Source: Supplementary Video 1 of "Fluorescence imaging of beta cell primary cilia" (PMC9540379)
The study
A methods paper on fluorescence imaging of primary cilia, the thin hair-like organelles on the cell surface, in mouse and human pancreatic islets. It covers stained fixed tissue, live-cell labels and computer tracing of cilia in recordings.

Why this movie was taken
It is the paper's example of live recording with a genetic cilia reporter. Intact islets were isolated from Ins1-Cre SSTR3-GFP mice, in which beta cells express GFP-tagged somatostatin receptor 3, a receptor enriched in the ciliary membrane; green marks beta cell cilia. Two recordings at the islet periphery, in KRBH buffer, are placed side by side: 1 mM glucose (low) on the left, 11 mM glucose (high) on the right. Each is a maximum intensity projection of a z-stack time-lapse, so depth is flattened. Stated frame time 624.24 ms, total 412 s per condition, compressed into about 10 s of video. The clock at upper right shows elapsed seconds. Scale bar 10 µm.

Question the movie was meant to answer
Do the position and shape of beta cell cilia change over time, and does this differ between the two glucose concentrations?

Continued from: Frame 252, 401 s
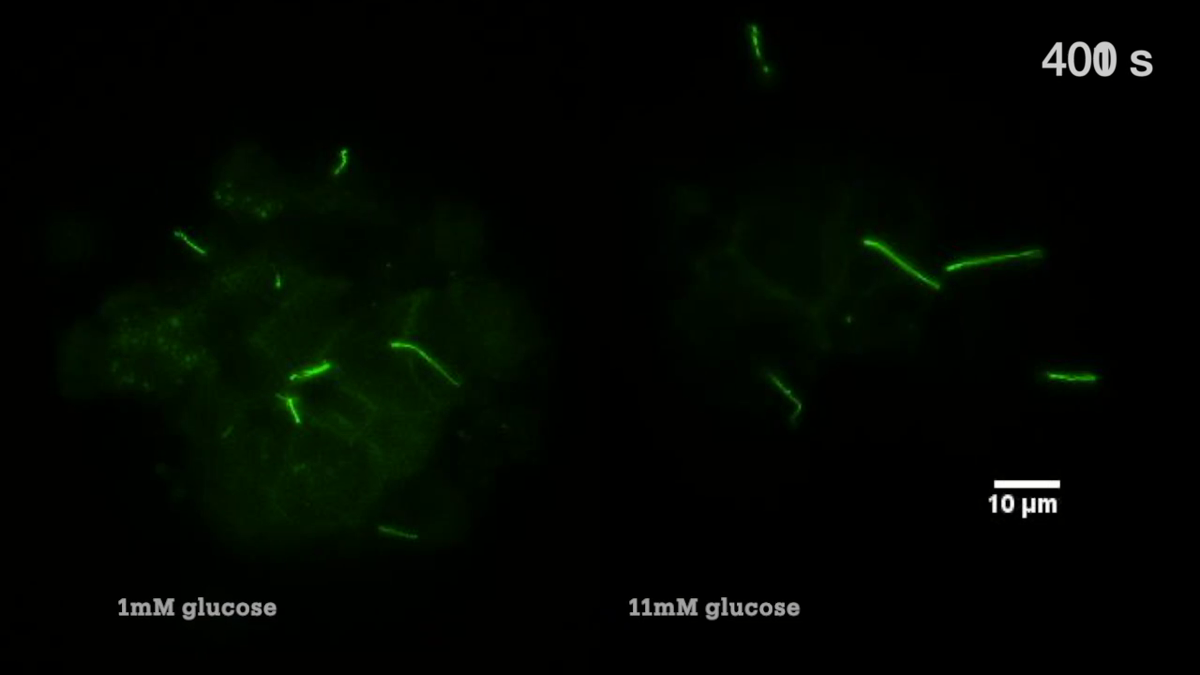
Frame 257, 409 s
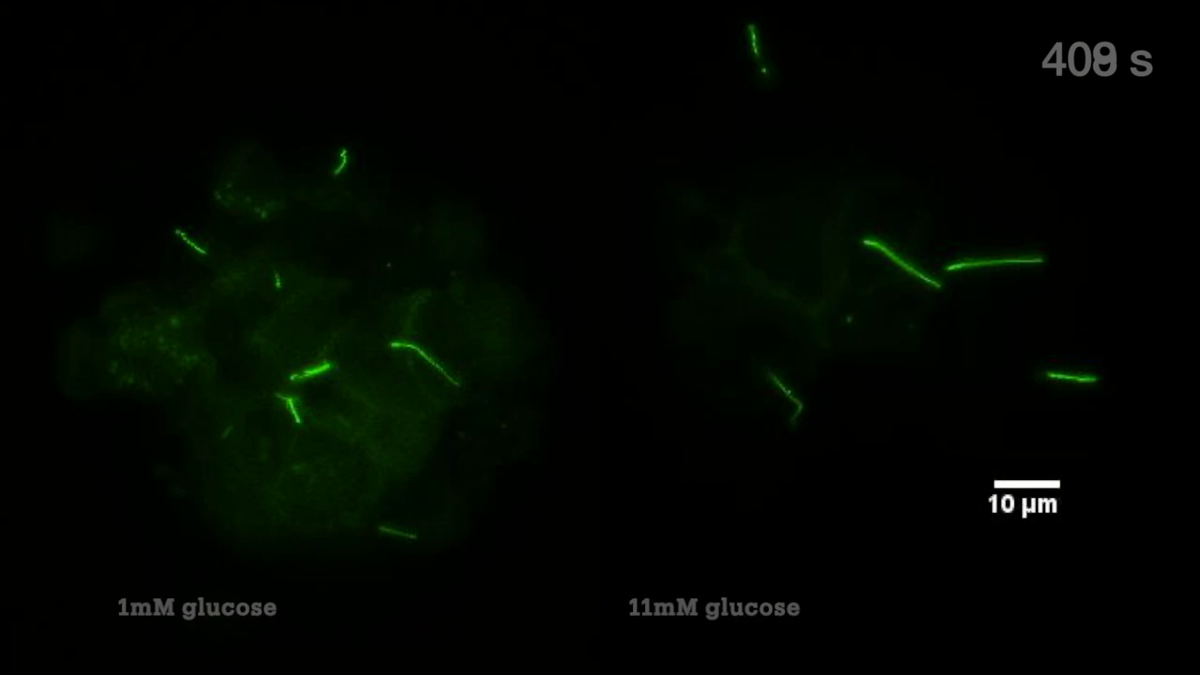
The long high-glucose cilium bends downward once more. Its tip lies a little over 1 µm lower at 409 s than in the preceding z-stack. The picture refreshes only about every 7 s, so the apparent suddenness comes from that update; the average rate is about 0.15 µm/s, similar to its recent shifts and no faster than the large sweep near 133 s. The base stays fixed and the proximal shaft keeps most of its slope while the distal half levels off, so flexing along the axoneme contributes as well as pivoting.

The short cilium's outer end dips by about 0.2 µm in the same update, while the neighbouring cilium and punctum stay nearly put. A brief push from the buffer on the two freest shafts could explain that, but thermal bending or a force generated in the long cilium or at its base fits equally well.

At low glucose, the uppermost cilium stays bent near its tip and the others show no large movement, so the contrast remains, with its cause unresolved.

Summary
A beta cell primary cilium is a membrane-covered microtubule shaft anchored by a basal body. SSTR3-GFP reports its ciliary membrane. At 11 mM glucose, the long cilium at the islet edge swung about its inner end through roughly 35°, while its shaft alternated between arched and straighter. Its tip covered about 9 µm between its highest position at 45–53 s and its lowest near 230 s, including a 4 µm sweep between 117 and 133 s. It held still from roughly 318 to 343 s, then shifted by up to about 1 µm between stacks. The short and uppermost cilia also pivoted, and the steps of the three showed no correlation across the recording, which argues against one uniform flow. Part of the movement is drift: the long cilium's base moved about 1.7 µm and a nearby punctum about 1.2 µm, and one side of this islet faded out of the imaged depth, taking a faint cilium with it. At 1 mM glucose, the uppermost cilium repeatedly changed shape, another edge cilium pivoted through about 17°, and cilia over the islet barely moved. Motors, cortical forces, local flow and thermal bending could all contribute.

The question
Partly. Cilia position and shape clearly change over time. At high glucose the long cilium goes from steeply raised at 53 s to below level near 230 s, raised again at 345 s and nearly level at 409 s. At low glucose the uppermost cilium is hooked at its tip at 83 s, smooth at 240 s and bent below the tip at 409 s. The largest excursions are at high glucose, but cilia of similar length at free edges differ less: about 25° for the short high-glucose cilium and 17° for the low-glucose edge cilium. The long high-glucose neighbour lying against the islet turned only about 5°. Length and freedom to move may therefore explain much of the contrast. The movie does not show that glucose causes it: each condition has one islet, and no cilium is followed through a glucose change. Stacks were refreshed about every 7 s at high and 10 s at low glucose, so fast beating could not be followed. Flattened depth also hides tilting, and active force is not distinguished from passive movement.

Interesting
The low-glucose uppermost cilium bends at more than one place: a hook at the tip, a bend just below it, and at times a mid-shaft angle. Other work finds that the distal part of beta cell axonemes has mostly single microtubules (PMC11502866), which could make the tip flexible. I am fairly sure of the recurrent bending, unsure of the cause. Three-dimensional tracing followed by electron microscopy of that cilium could test it.

The high-glucose uppermost cilium loses its thick bright inner end gradually; a dim gap appears there at about 270–290 s and then widens, leaving a bright spot that remains at 409 s. Loss of part of the shaft from the imaged depth is the simplest reading, since other parts of this islet also fade. Receptor accumulation or a forming ectosome is possible. Confidence is low. A membrane dye plus an axoneme or basal body marker, imaged in three dimensions, would help separate these.

The long high-glucose cilium alternates pauses with swings. Dynein has been reported in islet cilia (PMC9751591), but later work found no motility proteins in beta cell cilia and points instead to Brownian motion and actin around the basal body (PMC11502866). The pauses are moderately certain at this sampling, the cause is not. Faster imaging with tracer beads, dynein and actin inhibition, and glucose switching on one islet, alongside calcium recording, would test it.

